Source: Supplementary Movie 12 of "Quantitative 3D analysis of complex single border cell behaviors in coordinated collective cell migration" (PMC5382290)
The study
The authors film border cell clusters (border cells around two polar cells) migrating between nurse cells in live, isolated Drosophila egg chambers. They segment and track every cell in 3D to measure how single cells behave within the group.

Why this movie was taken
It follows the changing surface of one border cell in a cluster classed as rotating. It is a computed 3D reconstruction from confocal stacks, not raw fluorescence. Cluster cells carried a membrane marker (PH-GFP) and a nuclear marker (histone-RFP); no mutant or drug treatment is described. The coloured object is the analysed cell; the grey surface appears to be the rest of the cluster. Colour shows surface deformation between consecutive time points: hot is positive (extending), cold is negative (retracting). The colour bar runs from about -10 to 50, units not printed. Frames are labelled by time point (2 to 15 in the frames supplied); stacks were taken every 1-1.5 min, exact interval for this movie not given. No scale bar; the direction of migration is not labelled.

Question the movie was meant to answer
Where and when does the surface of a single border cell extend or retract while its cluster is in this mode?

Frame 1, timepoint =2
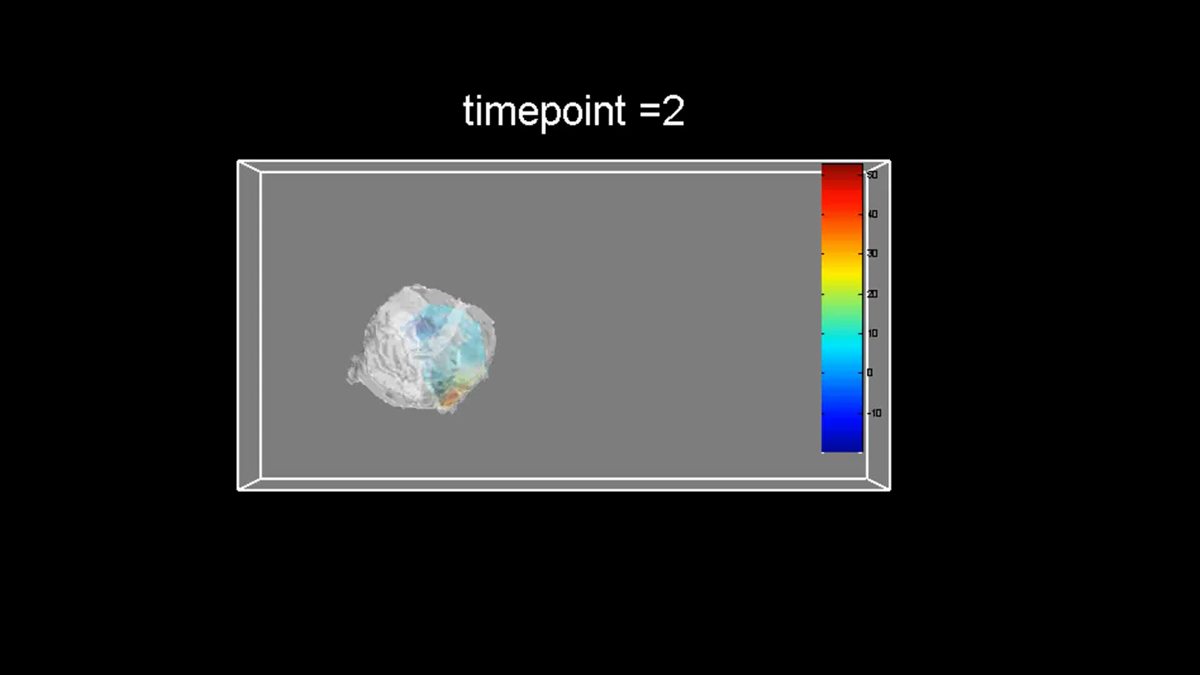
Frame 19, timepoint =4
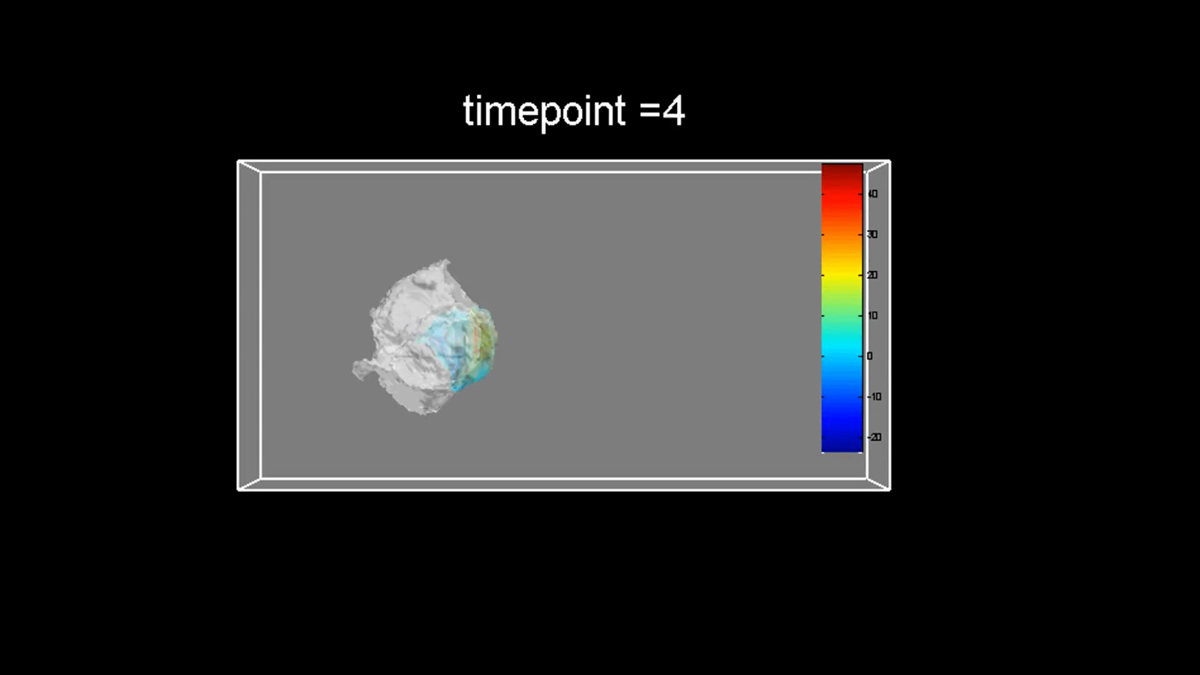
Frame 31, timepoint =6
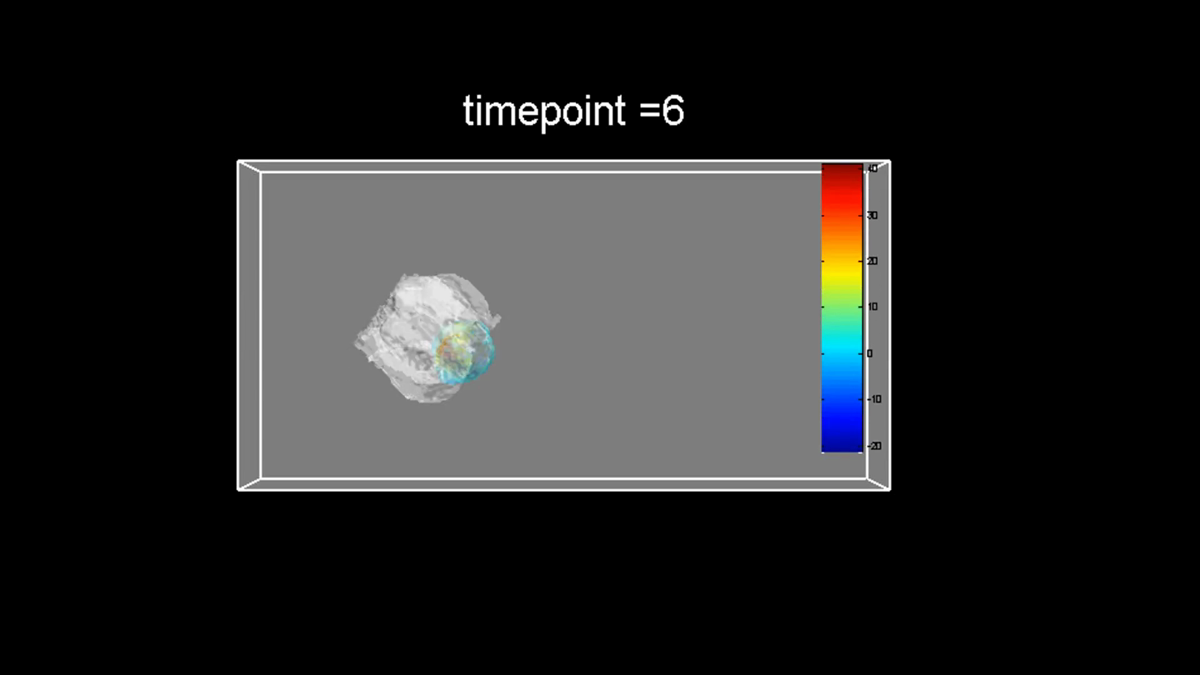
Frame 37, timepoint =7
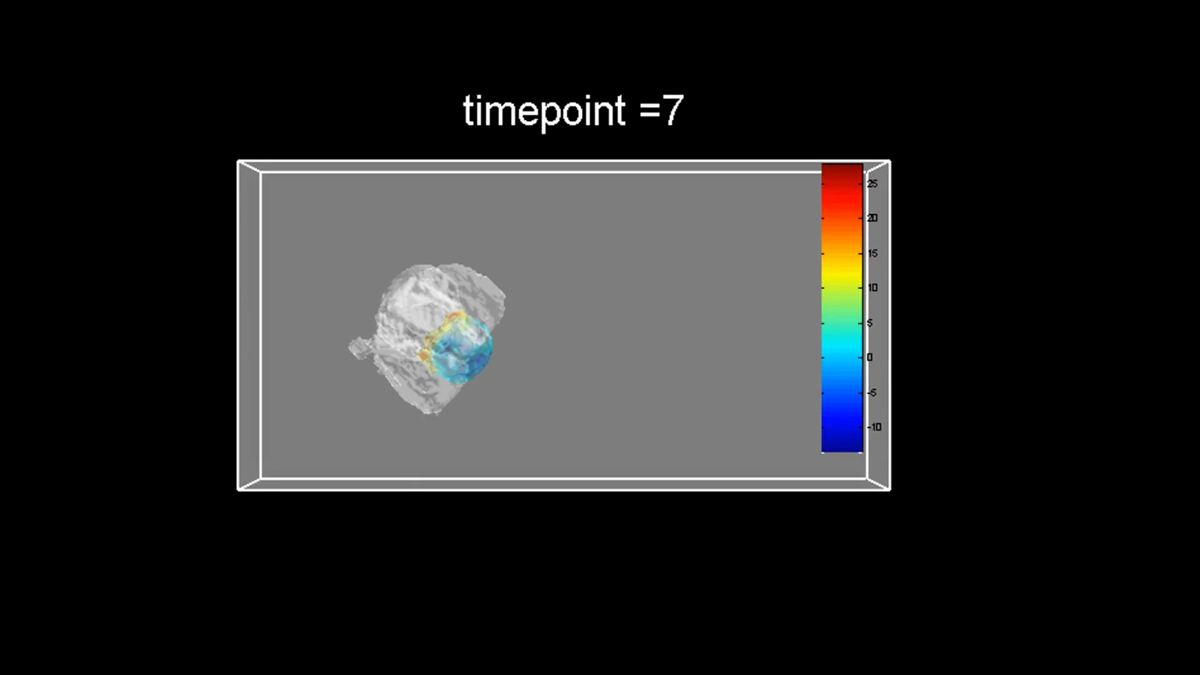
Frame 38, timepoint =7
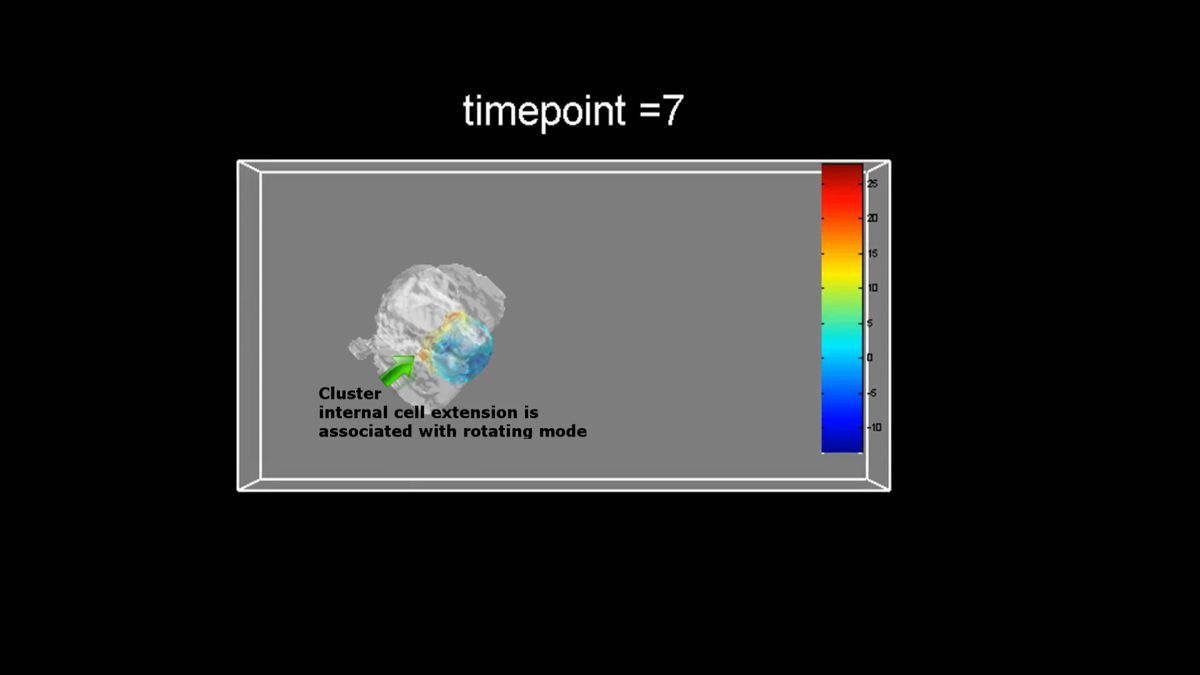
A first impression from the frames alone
Different cells protrude at nearly the same place in the surroundings as the cluster turns past it. A narrow knobbed projection leaves the far-side margin at time points 2 and 4, is replaced by a blunt corner at 6, returns as a thin-necked knob at 7, and a pointed corner lies close by at 11. The site barely moves in the view while the cells are carried round. The earlier notes assign the corner at 6 and the knob at 7 to different cells, using the companion movie. If a protrusion belonged only to its cell, it should travel with the rotation. A fixed site suggests an outside cue or hold, such as a crevice or adhesive junction between nurse cells, or a guidance direction, that each cell probes in turn. The knob could be a tip caught in such a crevice. The nurse cells are not shown, so this is a guess, and a few coincident positions in one projection could arise by chance.

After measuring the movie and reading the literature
Rear knob keeps its place as cluster turns
In one turning fly border cell cluster a small knob or corner stayed at the rear of the cluster at 12 of 12 early time points while the software assigned it to different cells, but no surrounding tissue is shown and some changes of owner may be labelling errors.

What could not be tested comes first. No nurse cells, adhesion marker, depth or raw membrane signal of this cluster is available, and no second rotating cluster with cell surfaces was opened. The suggested cause, a crevice or adhesive hold, is therefore untested, and all counts come from one cluster.

Border cells move as a small cluster between nurse cells, and at times the cluster tumbles. The first reader saw a knob at the left margin that seemed to stay put while cells were carried round. It is there: Movie 12 has only 14 distinct time points, with a knob or corner at this margin from 2 to 12. Movie 4 shows evidently the same cluster with cells coloured. The tip lies at 184-208 degrees at 12 of 12 time points while the orange nucleus moves about 143 pixels. It drifts by about 75 pixels, so it is held to a pole and not to a point. Peaks recur within 12 degrees of one direction at 11 of 12 time points, against 7.7 expected (p=0.014), with blocks chosen after the fact.

Ownership is weaker. Seven of 12 labels are green, and the green cell stays beside the knob. The labels run green, blue, magenta, green at 4-7 while the knob at 4, 5 and 7 looks alike, as a mislabelled single protrusion would. The authors admit segmentation errors near close membranes. Magenta's later broad corner, 35-38 pixels lower, is a better case for a second cell.

Over the full movie a fixed tissue site fails: the rear tip, found in 30 of 40 time points, travels about 257 pixels with the cluster as its label goes from green to magenta to light blue. At the front upper pole a tip is present in 18 of 19 time points (22-40), labelled orange, green, then magenta; green and magenta tips coexist at 37-38. No chance model was run on these later counts.

What is seen is a recurring direction with changing labels. A tail of the cluster, a nurse cell seam or a guidance direction would each fit, and I cannot separate them.

The source paper already says that external protrusions squeeze between nurse cells and that cells change position by rotation. Figures 1, 3, 5 and 6 and the supplement text show no analysis of site reuse; Figures 2 and 4 were not opened. The other paper I opened states that tissue topography guides border cells; I did not read the work it cites. This is a modest new case of a known kind.

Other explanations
1. One persistent protrusion of the green cell through tp1-9, with the label misassigned at tp5 and 6 (about 30% as the account of the finding as stated; about 50% for tp4-7 alone, where it can also hold alongside the best explanation). For: labels run green, blue, magenta, green over four consecutive time points while the thin-necked knob at 4, 5 and 7 looks alike; the watershed is seeded from nuclei and its errors near close membranes are admitted. Against: the neck vanishes at 6, and magenta from 10 is a broad corner 35-38 px lower.
2. A rear tail of the cluster itself, no tissue site. This is a version of the narrowed claim, not separable from a nurse cell seam or guidance cue here. For: it is opposite the net rightward travel and moves with the cluster. Against: by itself it does not account for the front succession.
3. Chance overlap in projection (about 10%). For: about 3.6 peaks per time point. Against: p=0.014 and 0.034 with post-hoc blocks.
4. Segmentation fragment or leakage into nurse cell membrane (about 10%). For: the border cell nuclear label and nurse cell membrane marker have similar spectra, and the cluster mask volume is held constant. Raw signal of this cluster was not seen, so it is not excluded.

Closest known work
Nearest opened: PMC5382290 (source). Same: this cluster, external protrusions squeezing between nurse cells, cells changing position by rotation. Left as new: only the observation that, in one cluster, the protruding direction persists while the labelled owner changes.

PMC13128136 (opened by keyword passages). Same: states that topography guides border cells (citing Dai 2020, PMC8103818) and that Prasad and Montell saw lateral and rearward protrusions and positional rearrangements. Differs: a model with the cluster as one body, no cell identities.

PMC8103818 (Dai 2020, not opened; only known here through that citation): may already contain the idea of protrusion at nurse cell junctures; unchecked.
PMC6743363 (Mishra 2019, not opened): lead only.
PMC6718686 (abstract only): protrusions restricted to leader cells, contractility at the rear; not about rotation or site reuse.

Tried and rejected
Tip detection in the main movie failed; Movie 4 was used. The Movie 4 inset was examined for depth but the knob is hidden, so 3D coincidence is untested. The blue label at tp5 could not be assigned to a particular cell. Movie 7 shows only nuclei. Movie 1b was refused by the limit. A fixed tissue location was rejected for the whole movie because the rear tip travels with the cluster. Searching the title of Dai 2020 did not return it.

